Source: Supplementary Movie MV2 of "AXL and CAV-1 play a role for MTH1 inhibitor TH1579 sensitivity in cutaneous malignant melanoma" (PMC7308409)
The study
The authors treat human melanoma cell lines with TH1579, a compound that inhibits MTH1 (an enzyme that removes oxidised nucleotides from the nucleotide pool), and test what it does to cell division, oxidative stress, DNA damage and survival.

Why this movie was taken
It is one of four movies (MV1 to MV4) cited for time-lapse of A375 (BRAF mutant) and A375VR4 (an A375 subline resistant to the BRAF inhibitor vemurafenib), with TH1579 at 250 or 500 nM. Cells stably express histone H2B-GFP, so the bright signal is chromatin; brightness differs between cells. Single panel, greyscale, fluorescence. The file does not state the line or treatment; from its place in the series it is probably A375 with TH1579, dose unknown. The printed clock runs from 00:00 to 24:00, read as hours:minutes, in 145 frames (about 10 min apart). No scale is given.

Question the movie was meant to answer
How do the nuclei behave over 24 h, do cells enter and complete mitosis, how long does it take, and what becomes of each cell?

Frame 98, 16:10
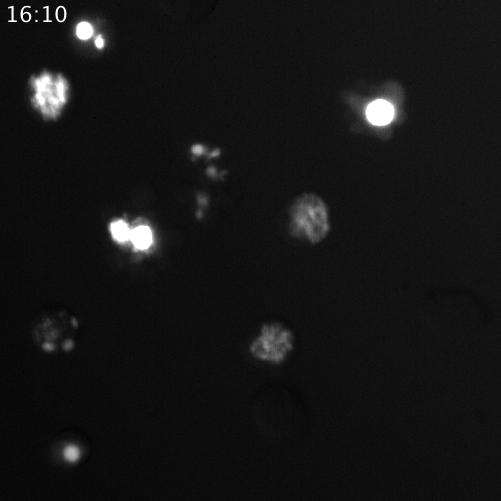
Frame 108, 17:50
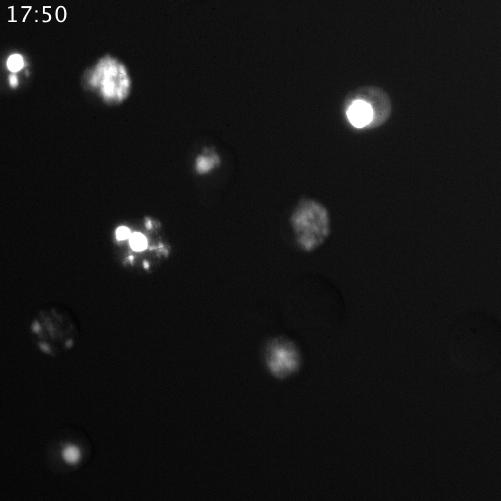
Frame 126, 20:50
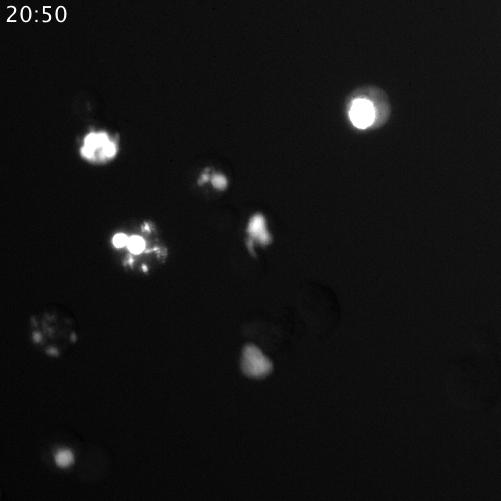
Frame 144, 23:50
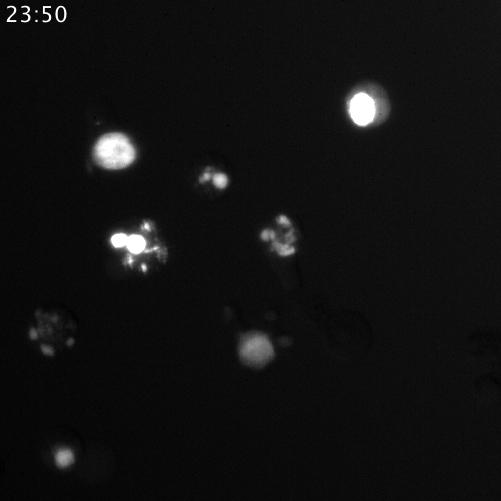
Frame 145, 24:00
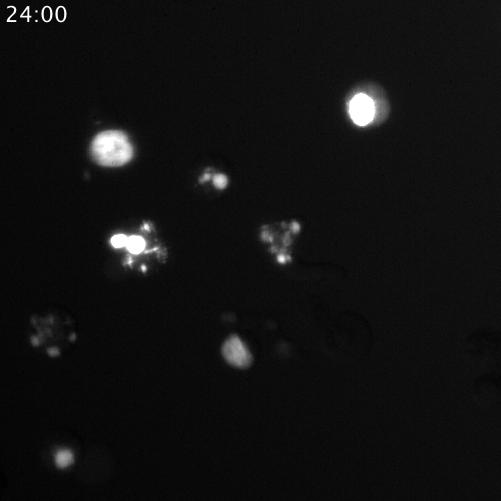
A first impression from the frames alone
A bright core inside a wide diffuse disc at 20:30 may be an anaphase along the viewing axis, followed by reunion of the two sets. Seen: a sharp plate at 19:50 becomes at 20:30 a compact bright core within a smooth, dimmer disc clearly broader than the earlier chromatin. By 20:50 a lobed mass lies away from it beside a faint, nearly empty lobe. A plate turned face-on should look evenly broad, not core plus halo. Inference: one chromatid set in focus over another out of focus would give this picture, as would a tilted plate in a lifted, rounded cell, or released H2B-GFP filling the cell. If it was axial anaphase, the smooth nucleus formed later is a failed division, not checkpoint slippage, and the movie's count of no anaphase is wrong by one.

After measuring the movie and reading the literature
Glowing halo is probably one tilted chromosome plate
In one drug-treated melanoma cell the chromosomes look for a single frame like a bright core in a dim disc, but ten minutes later they are in one mass carrying too much signal for half a set, so the view is most likely one undivided plate seen tilted and out of focus, although a very brief split and reunion cannot be ruled out.

Untested first: nothing in this movie can show directly whether sister chromosomes separated at 20:30. There is one focal plane, one frame per 10 min and no centromere, midzone or membrane marker. The image test came out undecided, with two equal discs fitting slightly better than one (rms 8.7-8.9 against 10-12, with more parameters).

The observation holds. In 1 cell, a side-on plate at 20:00 turns broad at 20:10 and shows a core in a smooth disc at 20:30. Stationary reference cells stay constant, so it is not a field-wide focus or exposure jump.

The reading as a failed axial anaphase is not supported. The decisive frame, 20:40, was not on the first reader's sheet: one curved bar, with two specks and a faint lobe behind it. Despite clipping it holds at least 175k of 260k, or 67%. In 2 of 2 control divisions one sister set is 45-51%. When an unsaturated control division is scaled to this cell's brightness and clipped in the same way, a plate gives 190-198k and one set 97-124k. The bar is also longer (40 px) than such sets (29-33 px), though shorter than plates (45-46 px). So it lies between, nearer the full set. Thickness does not discriminate. Later the single nucleus holds at least 99% of the earlier total, with the reservation that total signal varies by 10-20% during mitosis in other cells.

The same cell had already alternated between blurred discs and sharp plates from 19:20. The lower cell, never saturated, goes from plate through a blurred view to a compact mass at one side, with main-mass signal 72-78k before and 71-74k after. A tilted or cupped plate in a rounded, turning cell is therefore the simplest account, about 85%. Split and full reunion inside 10 min remains at about 10%, because conserved signal cannot exclude it. Free H2B-GFP is unlikely: the halo is 81 grey levels, the later lobe 8-17.

The outcome is known. Fig. 2h of the source scores exit without division as mitotic slippage, and the nearest opened paper reports it for the related TH588. Nothing here requires changing the count of no anaphase.

One weak lead remains. In 2 of the 3 cells still in mitosis late in the movie, chromatin ends at one side with specks by a faint lobe; the third throws off a piece and fragments. Whether this is a one-sided cleavage attempt or blebbing is untested.

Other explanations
(1) Axial anaphase at 20:30 with complete reunion by 20:40, about 10%. For: two-set fit slightly better; mitotic exit follows at once; conserved signal cannot exclude split plus reunion. Against: needs reunion, turn and 46-px shift within 10 min; no frame from 20:40 on shows two sets. 
(2) Axial anaphase with one set lost or left in the faint lobe, <1%: bar >=67%, final nucleus >=99%, lobe only 0.9-2.5k. 
(3) Released H2B-GFP filling the cell, about 2%: halo 81 grey levels, later lobe 8-17. 
(4) Death with condensation, about 2%: a smooth nucleus follows and enlarges (1627 to 2139 px, frames 126-145), unlike the dead bodies in the field. 
(5) Field focus or exposure artefact, <1%: references constant.

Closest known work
Nearest opened: PMC6789014 (passages): TH588, a related compound; most cells at high concentration stay in metaphase or exit without division (slippage). Same outcome; different compound and cells. PMC8657032 (passages): TH588, H2B-GFP with 15 z-planes; arrest, death, and anaphase with uncongressed chromosomes in 14.26% of U2OS cells, so anaphase under a related drug is possible. PMC7973795 (passages): TH1579 (karonudib) in lymphoma cells; prometaphase arrest, monopolar spindles, no anaphase detected. PMC7308409 (source, opened): slippage plotted. PMC9775511 (opened; no match for the search words). PMC6450912 (search abstract only): slippage defined. Left as new: nothing firm; only the unexplained one-sided position of chromatin at exit.

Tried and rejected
Forward models of frame 124 do not decide and slightly favour two discs. The automatic core-halo index flags dead, overlapping and interphase nuclei, so it gives no rate. Earlier thickness comparison with MV3 sets (14-16 px) was not brightness-matched; matched MV1 sets are 18-26 px thick, so thickness does not discriminate and was dropped. Length does (29-33 against 40 px). Tracking errors: the L track before frame 119 and after 128 follows the right cell, and UL rows before about frame 108 follow other or dead cells; not used. D1 segmentation unstable, not used. Searches for plate rotation and reunion of anaphase sets gave nothing on point.

